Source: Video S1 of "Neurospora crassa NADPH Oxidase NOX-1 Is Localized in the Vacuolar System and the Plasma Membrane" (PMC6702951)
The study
The authors tag NOX-1, an enzyme that makes superoxide, with the red fluorescent protein mCherry and film living cells of this filamentous fungus to find where the enzyme is during growth and development. Conidia (asexual spores) sown at high density form conidial anastomosis tubes (CATs), specialised structures for cell-cell fusion. Earlier work showed that mutants lacking nox-1 form CATs but cannot fuse.

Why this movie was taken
It is part of the first tests of the tagged protein. The strain lacks its own nox-1 and expresses NOX-1::mCherry from the constitutive ccg-1 promoter. Conidia were induced to form CATs on solid medium (the methods give 37°C for 4–5 h) and viewed live on an agar block by confocal microscopy. Single panel: NOX-1::mCherry in red over the bright-field image in grey. 12 frames; frame interval and total duration not stated. Scale bar 5 µm.

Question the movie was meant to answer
Where is NOX-1::mCherry in these conidia, how does the labelled material behave over time, and can the tagged protein stand in for the missing NOX-1 in cell-cell fusion?

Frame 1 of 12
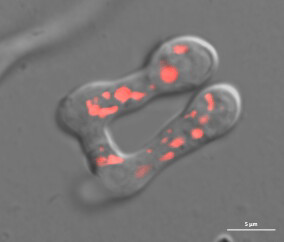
Sister spores of *Neurospora* normally sense each other, grow conidial anastomosis tubes toward one another, and dissolve the wall and merge membranes where they touch, so that cytoplasm and organelles are shared. NOX-1 is a membrane enzyme that moves electrons from cytosolic NADPH to oxygen, releasing superoxide on the far side of its membrane. Which membrane carries it therefore decides where the oxidant signal arises. Here the only NOX-1 is the mCherry-tagged version, so fusion would indicate that the tagged enzyme works.

Two elongated cells, each with a rounded, spore-like end, are already joined by a short bridge at their opposite ends. No cross-wall is evident, which suggests fusion, but only material crossing the bridge would show that the cytoplasm is continuous.

NOX-1::mCherry sits in internal compartments in both cells: round bodies up to nearly 2 µm across, elongated or clustered elements, and small puncta. A cluster lies within or at the lower end of the bridge. The plasma membrane shows no clear labelled outline. The range of shapes probably reflects a vacuolar-endosomal system, though ER is possible without a second marker. Constitutive expression, or mCherry surviving in degradative vacuoles, could exaggerate this internal pool.

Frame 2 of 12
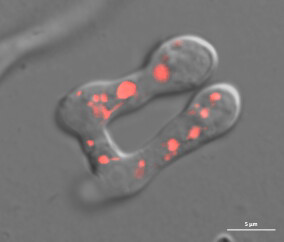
The NOX-1::mCherry compartments are being remodelled while the joined cells keep the same outline, so organelle dynamics here outpace growth. In the upper cell, the large body and the pointed element beside it have given way to one smoother body about 2 µm across. This would fit vacuole-like compartments fusing, although rounding up or a shift in depth could look the same. Nearby, the thick rod has become a branched cluster with a thin tubule, and the cluster in the bridge is now a round body with a fine tail. Spheres and tubules that reshape like this strengthen the case for a vacuolar-endosomal network, probably moved and stretched along the cytoskeleton.

The largest bodies look filled rather than ringed. That could mean mCherry has been released into the lumen, or that the signal is saturated, so the label may not mark active enzyme.

Labelled material is again present in the bridge, but no compartment can be followed across it, so cytoplasmic continuity remains unproven.

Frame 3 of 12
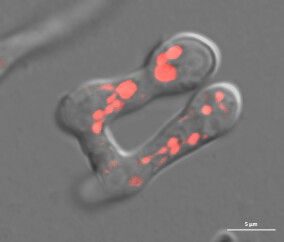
The NOX-1::mCherry compartments now line up as chains, which fits a tubular vacuolar network that swells and narrows along its length. In the upper cell, the branched cluster has become a row of beads running from the large body, which has held its place, to the mouth of the bridge. In the lower cell, thin strands link several bodies along the cell's long axis, probably following cytoskeletal tracks. Similar tubular vacuoles are known in *Neurospora* hyphae (PMC10124863), but bodies that merely touch would look much the same at this resolution.

In the upper spore-like end, the single round body is broader and now abuts two bright bodies where frame 2 showed only faint spots. One of these sites was already bright in frame 1, and the rim and interior of this spore end look different too. A change in focal depth therefore explains the gain better than vesicle arrival or fusion, and it probably accounts for part of the roughly 50% rise in labelled area across the pair. New NOX-1 synthesis is not needed.

The lower part of the bridge has lost its tailed body and keeps only faint label. That body could have moved into either cell or out of focus, so passage between cells is still not shown.

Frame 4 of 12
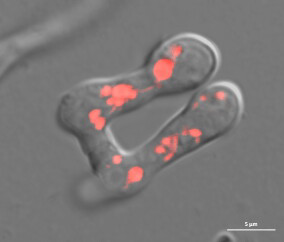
The NOX-1::mCherry compartments are joining and separating between frames, so the chains seen earlier look like temporary links in a dynamic vacuole-like system. In the upper cell, the row of beads has split: some bodies now crowd around the large one, while a pair remains near the bridge. A thin tubule reaches from this cluster almost to the large body in the spore-like end, which could let the two exchange membrane or contents, though neither transfer nor an unbroken lumen is visible. Motors or cytoplasmic flow could draw out such a tubule.

In the lower cell, the long chain has become a compact group. Its comb-like streaks suggest some elements move during a single scan, so bodies cannot be matched confidently between frames.

At the lower end of the bridge, a round body replaces faint label, and the dim body nearby is now bright and tailed. Both may have moved into focus, so the tailed body's earlier disappearance need not mean it left. Transfer between cells remains unproven, and the plasma membrane still lacks a labelled outline.

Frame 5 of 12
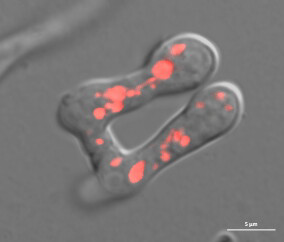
The thin NOX-1::mCherry tubule in the upper cell has become a beaded strand that meets the large body in the spore-like end, while that body and the main cluster have barely moved. This fits a vacuole-like network in which large compartments stay anchored while thin connections extend and swell between them. Membrane or contents could pass along the strand, but a row of touching vesicles would look the same.

Near the bridge, a single round body replaces the pair, and a smaller body now lies midway along the bridge. It may have split from the pair and moved about 2 µm, or come into focus. Its position suggests the bridge is open to organelles, but it has not been seen to cross.

In the lower cell, the tailed body is now larger and teardrop-shaped, with its point reversed, as expected of a deformable compartment pulled or pushed from different sides. The comb-like streaks have given way to an arc of beads, consistent with their being a motion effect.

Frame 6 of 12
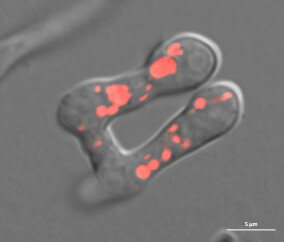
The thin link between the two large NOX-1::mCherry compartments of the upper cell has broken up, leaving short separate pieces, so it was a transient connection and not a fixed duct. A tubule can pinch into fragments or retract, though parts may simply have left the focal plane. The large body in the spore-like end is now broader, about 2.8 µm long. Absorbed membrane could contribute, but the strand looks too thin to explain it alone; flattening or a neighbour fusing is also possible.

In the lower cell, two touching spheres replace the teardrop. The compartment may have divided, or rounded up and met another, perhaps the body now missing from the lower end of the bridge.

The mid-bridge body has dimmed but hardly moved, so directed transit gains no support. Two round, unlabelled outlines about 2 µm across, possibly nuclei, are visible in bright field: one in the upper spore-like end, and one in the lower cell beside the bridge, where it has stayed since the first frames. Both lack obvious label, which suggests NOX-1::mCherry marks particular compartments rather than every large organelle.

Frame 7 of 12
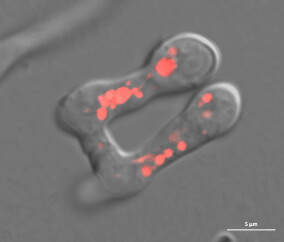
The large NOX-1::mCherry compartments seem to be clusters that loosen and regroup, rather than vacuoles that steadily fuse and grow. In the upper cell, the compact mass has spread along the cell's axis into a lumpy row with separate round bodies visible in it, as expected if vesicles had docked without fully merging. Prevacuolar compartments of *Neurospora* hyphal tips, 1–3 µm clusters of small vesicles or tubules, also change shape within seconds (PMC10124863). The large body in the spore-like end is back to about 2 µm and rounder, so its earlier broadening was not lasting growth.

In the lower cell, the touching spheres have given way to several spaced along the long axis, with a streaked element beside them, probably moved by cytoskeletal tracks or flow. A focal shift accounts for part of the change: the cell's edge looks different, labelled area has dropped by about a quarter across the pair, and the unlabelled round outline beside the bridge is no longer clear.

Only a faint body remains midway along the bridge, nearly stationary. The bridge is now almost free of label, through departure of its bodies or loss of focus. Organelle passage between the cells is still not shown. The unlabelled round outline in the upper spore-like end persists, supporting a real organelle without detectable NOX-1::mCherry.

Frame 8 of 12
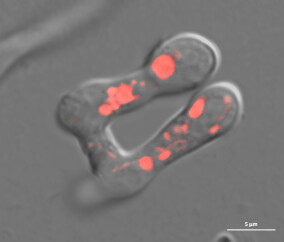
NOX-1::mCherry now appears as an outline as well as in filled bodies, giving the first hint that some of it lies in a membrane around an unlabelled interior. In the middle of the lower cell, thin curved strands form an open loop nearly 2 µm long. This could be the limiting membrane of a vacuole, ER around a nucleus or simply a bent tubule. The filled bodies still allow for released mCherry or saturated signal.

The lower cell's row of spheres has given way to mixed shapes, including an elongated body at the neck of its spore-like end and a thin arc further in. In the upper spore-like end, the large body is smoother and about 2.4 µm wide. It may have absorbed its small neighbours, but the cell edges and the unlabelled round outline also changed, so focus may contribute.

Short strands now run from near a lower-cell body toward and into the bridge. This fits tubules entering an open channel, but they are interrupted and no crossing is seen.

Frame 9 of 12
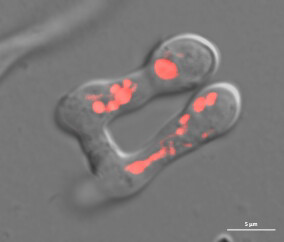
Separate NOX-1::mCherry bodies in the lower cell now appear joined into one tapered compartment about 4.5 µm long, with a bulb toward the bridge and a thick tail along the cell axis. It occupies the region where the round body and its neighbour lay, so they may have fused or been drawn out along cytoskeletal tracks; close contact below the resolution limit would look similar. A finer, interrupted strand continues from near its tail toward two bodies farther along, again fitting a tubular vacuole-like network.

The open loop has gone, with only short strands nearby. A bent tubule that rearranged would do this, but the upper cell's unlabelled round outline has also faded, so a membrane around an organelle may simply have left focus. The loop's identity stays open.

The bridge now lacks clear label. Its short strands may have retracted into the bulb, whose tip overlaps their former position, or left focus, so transfer remains unproven.

In the upper cell, distinct spheres again show within the cluster, supporting docking without full merging. The large body in the spore-like end has only flattened slightly.

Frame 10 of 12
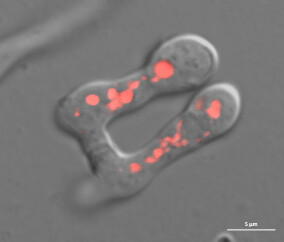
The lower cell's long NOX-1::mCherry compartment has come apart. A sphere about 1.1 µm wide remains where its bulb lay, then a gap, then two touching bodies, then a branched, beaded network with a tubule reaching toward the spore-like end. Fission of a stretched tubule into beads would explain this, possibly driven by membrane tension or dynamin-like proteins, as on other fungal vacuoles. So would separation of bodies that had only touched. Either way, the joined state was seen in only one frame.

In the upper cell, one sphere now stands clear of the cluster, nearer the bridge. On the other side, small bodies again bridge most of the gap to the large compartment, which is rounder and about 2 µm wide. This link recurs along the same path, suggesting a favoured track or tether.

One body in the lower spore-like end has blurred and dimmed, probably from moving out of focus.

Small puncta lie near the bridge's upper end, but none is seen crossing, and the plasma membrane still shows no labelled outline.

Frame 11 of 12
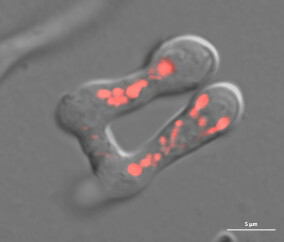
The NOX-1::mCherry compartments are regrouping in both cells, further evidence that the earlier breaks and links are reversible. In the upper cell, the sphere that stood apart is probably the body now back against the cluster, while the cluster's largest member has joined its neighbour into one tapered body, by fusion or close contact. The large body in the spore-like end is smaller, about 1.7 µm wide, with a soft edge, so it is probably leaving focus rather than losing membrane.

In the lower cell, the two touching bodies now abut the sphere near the bridge, which has grown from about 1.1 to 1.5 µm across, through fusion or better focus. The branched network has opened into a thin rod tipped by a bead, with a separate bead beside it, as expected of a tubule that rearranges along cytoskeletal tracks. In the spore-like end, the dim body is bright again, supporting its loss of focus. The bilobed body has probably moved to the cell edge, trailing a tail.

Faint puncta lie in the upper half of the bridge, and a faint streak about 2.4 µm long runs across its lower part rather than along it. The streak could be a tubule or a small body moving during the scan. Small labelled material is back in the bridge, far less than in the first frames, and no crossing is seen.

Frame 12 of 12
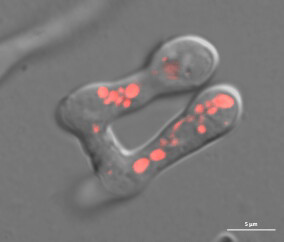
The NOX-1::mCherry system ends still reorganising. In the lower cell near the bridge, two smooth ovals about 1.7 and 1.9 µm long replace the sphere and its lumpy neighbours. Together they cover about the same area as that group did, roughly 3.5 µm², as expected if touching vacuole-like bodies merged. In its spore-like end, an oval about 2 µm long lies where no label was seen, while the tailed and bilobed bodies are gone; either may have moved there, or both fused. A curved strand again skirts a rounded unlabelled area, as the open loop did, which keeps alive the idea of a labelled membrane around an organelle.

The upper cell's tapered body has rounded up. Its spore-like end now holds only a dim, diffuse patch, probably because the large body, already smaller and soft-edged in the previous frame, has left focus.

The bridge holds a brighter body at its upper end and puncta at its lower end, but no crossing was ever tracked. NOX-1::mCherry stayed mainly in dynamic internal compartments. The joined cells suggest the tagged enzyme supports fusion, though the joining predates the movie.

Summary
In *Neurospora*, spores fuse through tubes that join their cytoplasm, and NOX-1 is needed for that fusion. NOX-1 passes electrons from NADPH across its membrane to oxygen, so the membrane carrying it decides where superoxide forms.

Two cells are already bridged in frame 1 and keep nearly the same outline to frame 12. The frame interval is unknown, so no rates can be given. NOX-1::mCherry lies in internal spheres, tubules and puncta that reorganise while the cells do not visibly grow. In the upper cell, a thin tubule reaches toward the large body in the spore-like end (frame 4), becomes a beaded link (frame 5) and breaks (frame 6). The central cluster loosens and regroups (frames 7–12). In the lower cell, a row of spheres (frame 7) gives way to a tapered compartment about 4.5 µm long (frame 9), which separates (frame 10); smooth ovals lie there by frame 12. Label in the bridge dwindles, from nearly 2 µm² in frame 1 to almost none in frames 7–11. Focus shifts (notably frames 2–4, 6–7 and 11–12) contribute to many apparent gains and losses. The whole fits a vacuolar or prevacuolar network, with contact, fusion and fission hard to tell apart.

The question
Partly answered. Every frame shows NOX-1::mCherry mainly in internal compartments, without a labelled plasma membrane outline. The display cuts dim signal to zero and clips the brightest bodies, so a weak surface or ER pool could be hidden. Prevacuolar compartments of *Neurospora* hyphal tips, 1–3 µm across and changing shape within seconds (PMC10124863), are a good match, but identity is not settled without a second marker. In the study's Video S3, most GFP-YPT-52 endosome signal lies apart from NOX-1::mCherry, which argues against that endosome class as the main site, though its label forms thinner strands than here.

The behaviour is clear: labelled material repeatedly links, separates and changes shape (frames 4–6 and 9–12).

Replacement of NOX-1 is only supported. Joined cells whose only NOX-1 is tagged suggest rescue, since mutants reportedly cannot fuse. However, the joining predates frame 1, this is one pair without a mutant control, and labelled bodies seen in the bridge in most frames were never tracked across.

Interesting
1. The upper cell's link recurs along one path (frames 4, 5 and 10), which could mean a favoured cytoskeletal track or membrane tether. Confidence is moderate for recurrence and low for mechanism. Fast 3D imaging with labelled microtubules or actin, plus depolymerising drugs, would test it.

2. The largest bodies look filled, with no clear rim (frames 4, 9 and 12), but they sit at the display ceiling, so a rim could not be seen. Free mCherry in degradative vacuoles remains possible and would overstate intact NOX-1. Confidence is low. Lower exposure, immunoblots for cleaved tag, a vacuolar dye and native-promoter expression would help.

3. The bridge, roughly 3 µm wide, loses nearly all its labelled bodies by frame 7, and the rounded cell ends beside it hold little label throughout. Large compartments may leave or be excluded, perhaps by the unlabelled round organelle beside the bridge's lower end (frames 1–6), but that organelle also fades at frame 7, so focus may explain part of the loss. Confidence is moderate for the pattern in this pair and low for the cause. Nuclear markers, photoconvertible NOX-1, 3D stacks and many more pairs would test it.

